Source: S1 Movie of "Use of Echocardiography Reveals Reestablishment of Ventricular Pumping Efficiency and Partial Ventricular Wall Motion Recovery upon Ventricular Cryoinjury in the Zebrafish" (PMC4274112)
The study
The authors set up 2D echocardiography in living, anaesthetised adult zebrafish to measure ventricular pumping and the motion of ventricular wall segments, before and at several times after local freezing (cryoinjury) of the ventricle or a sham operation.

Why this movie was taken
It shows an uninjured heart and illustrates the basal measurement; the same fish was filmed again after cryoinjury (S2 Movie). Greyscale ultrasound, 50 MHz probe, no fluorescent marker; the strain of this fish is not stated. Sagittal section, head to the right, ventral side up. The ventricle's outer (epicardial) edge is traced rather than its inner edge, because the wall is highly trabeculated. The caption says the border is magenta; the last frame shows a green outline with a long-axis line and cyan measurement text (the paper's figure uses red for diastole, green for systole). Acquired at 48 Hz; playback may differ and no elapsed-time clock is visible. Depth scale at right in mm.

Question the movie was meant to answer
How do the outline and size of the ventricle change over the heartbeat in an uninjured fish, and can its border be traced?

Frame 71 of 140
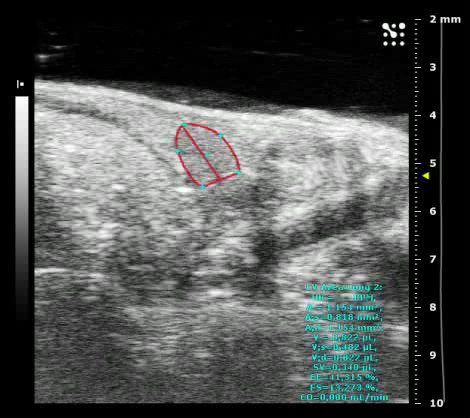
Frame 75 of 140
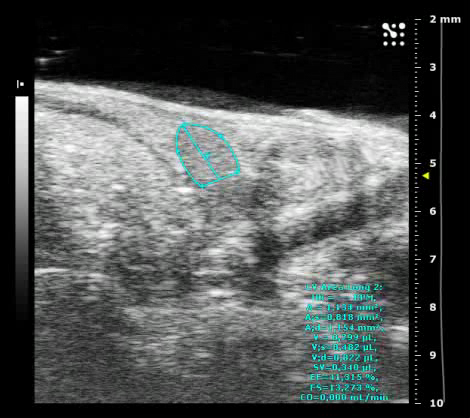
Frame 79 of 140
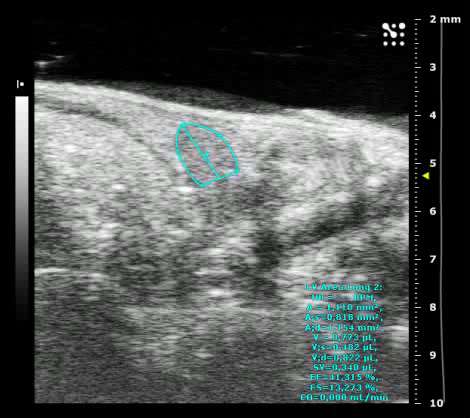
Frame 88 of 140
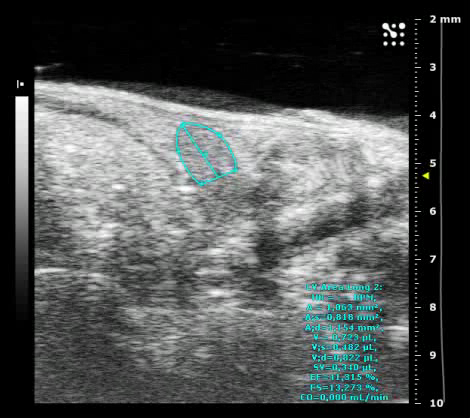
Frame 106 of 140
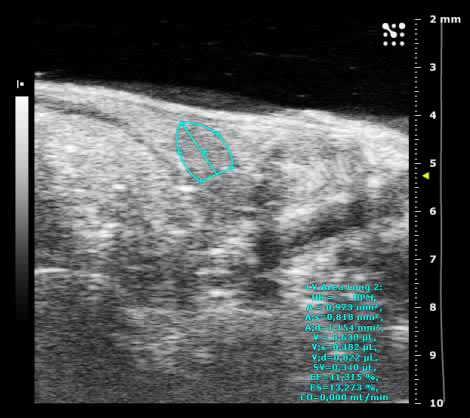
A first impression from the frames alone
The measured stroke rests mostly on the headward wall and base, while the tail-side wall barely moves. The tail-side edge of the outline stays almost in place between the diastolic and systolic traces, while the headward edge and base come in by roughly 0.2 mm each (rough estimate from the panels). The notes put the tail-side tissue movement at about 0.03 mm. The area-length formula implies a mean width falling from about 1.07 to 0.88 mm, so that wall supplies only about a sixth of the narrowing. The ventricle may be tethered on its abdominal side (septum, pericardium, liver) and shorten toward that anchor. If so, normal segments differ strongly before any injury, and a wall-motion score after freezing needs a segment-by-segment baseline. The most mobile border is also the least clear one.

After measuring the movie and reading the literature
Uneven wall motion depends on reference point
In this ultrasound movie of one healthy zebrafish heart, the drawn outline looks pinned on its tail side, but once the outline's overall shift is removed its two side walls come in by similar amounts, so the movie does not show that the tail-side wall is inactive.

The first reader saw a ventricle whose tail-side edge stays put while the headward edge and base come in by about 0.2 mm, and proposed an abdominal tether. The decisive tests, independent retracing, a second plane and raw-data strain, cannot be run from this file, and attachment was not tested. What follows concerns one uninjured traced heart.

Corner positions agree with the reader. The tail-side extreme of the outline stays at one pixel column from frame 71 to 139, the headward base corner moves about 0.21 mm tailward and the lower base corner about 0.21 mm ventrally. The outline's centre also shifts about 0.18 mm. Its area falls almost linearly between one red and one green outline (R2 0.995), so the intermediate outlines are probably interpolated and the evidence is essentially two drawn traces.

Normal to each wall, tail, head and base come in by 28, 50 and 245 um in the image frame; 62, 62 and 146 with the apex fixed; 84, 77 and 77 with the centroid fixed; 81, 92 and 52 with the corner mean fixed. Similar side-wall motion after removing the shift, in three of three moving frames, is what the finding named as its refutation. Centroid-fixing partly forces that result; apex-fixing does not in the same way. No error bar was obtained. Most of the lost area is at the base.

Several measurements run the other way. The head wall moves more in the image frame. In another phase of the movie, head-side tissue moves up to 86 um, more than tail-side tissue, although tissue far headward moves with it. Between the two traced moments, however, tissue outside the tail wall moves inward 4-47 um and outside the head wall -6 to 21 um. Surrounding tissue is not the epicardium, so neither result settles wall motion.

None of four other movies repeats the claim clearly. S2, the same fish after injury, is opposite in the image frame and equal only when centroid-fixed; apex-fixed it is unequal (-49/59 um). S3 tail-side tissue moves; S6 tail-side tissue is still but drift is not excluded; S10 cannot be measured there.

The source paper scores uninjured segments as normal and reports no displacement by wall; Fig 1B,C and Fig 4 do not add one. PMC4390243 already reports slightly greater anterior-wall activity in adult zebrafish by speckle tracking.

Verdict: mostly a reference-frame effect in two manual traces; a small real anterior excess would not be new; tethering is untested.

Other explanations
These are not mutually exclusive with the best explanation, so figures do not sum to 1.
1) Abdominal-side tethering, with shortening toward an anchor. For: static tail extreme, still tail patches in S6; the outline's shift toward the tail/ventral side is itself what an anchor might give. Against: tail wall comes in as much as the head wall in 3 of 3 moving frames; opposite image-frame pattern in S2, confounded by injury; S3 tail-side tissue moves. Attachment untested in any movie. About 0.1.
2) Modestly greater activity of the anterior wall. For: PMC4390243; image-frame 28 v 50 um; larger head tissue motion in another phase. Against: near-equal after removing shift; head-side tissue motion is shared by the far-head patch, so it may be bulbus or jaw/body movement. About 0.3.
3) Tracing choices. For: surrounding tissue moves 0-1 px-scale amounts on the head side against a 10 px corner shift; paper admits about 20% variability. Against: the epicardium can slide past its surroundings. About 0.3 as a contributor.
4) Probe or body drift. Far patches move about 0-1.5 px between the traced moments, too little for a 10 px corner shift. About 0.05.
5) Cycle mismatch: bulbus/headward tissue repeats about every 72 frames, so the two traces are nearly one such period apart. Unresolved; it would weaken the traces as a single stroke. About 0.15.

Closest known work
PMC4390243 (opened): speckle tracking of adult zebrafish ventricle, long axis, six segments; anterior wall segments 'appear to generally display slightly greater activity', anterior higher than posterior wall and apex, and segmental tracking before/after cryoinjury. Same: unequal wall motion and segment-level analysis. Differs: a slight difference in activity, no pinned wall and no tether; that its anterior wall is the headward/ventral wall here is my inference. Left as new: only the tether idea, which is untested. PMC4274112 (source, opened): four-segment score, all normal before injury. PMC7677892 (abstract only): human model in which pericardium limits epicardial displacement; a mechanism lead only.

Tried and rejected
Template tracking inside the ventricle and at the base: unstable, often at the search limit. Speckle-activity edges: head edge varies about 2-20 px from the axis and follows activity level, not wall position. Across-axis outline sampling: noisy and gives tail shares of 0.43-0.67; replaced by contour distances, but reported. S10 tail tracking: fails. My earlier statement that tissue is static over frames 75-115 was too strong; tail-side patches still relax there. Not run: retracing sensitivity, so no error bar on the outline values. Searches for tethering in fish found no match.

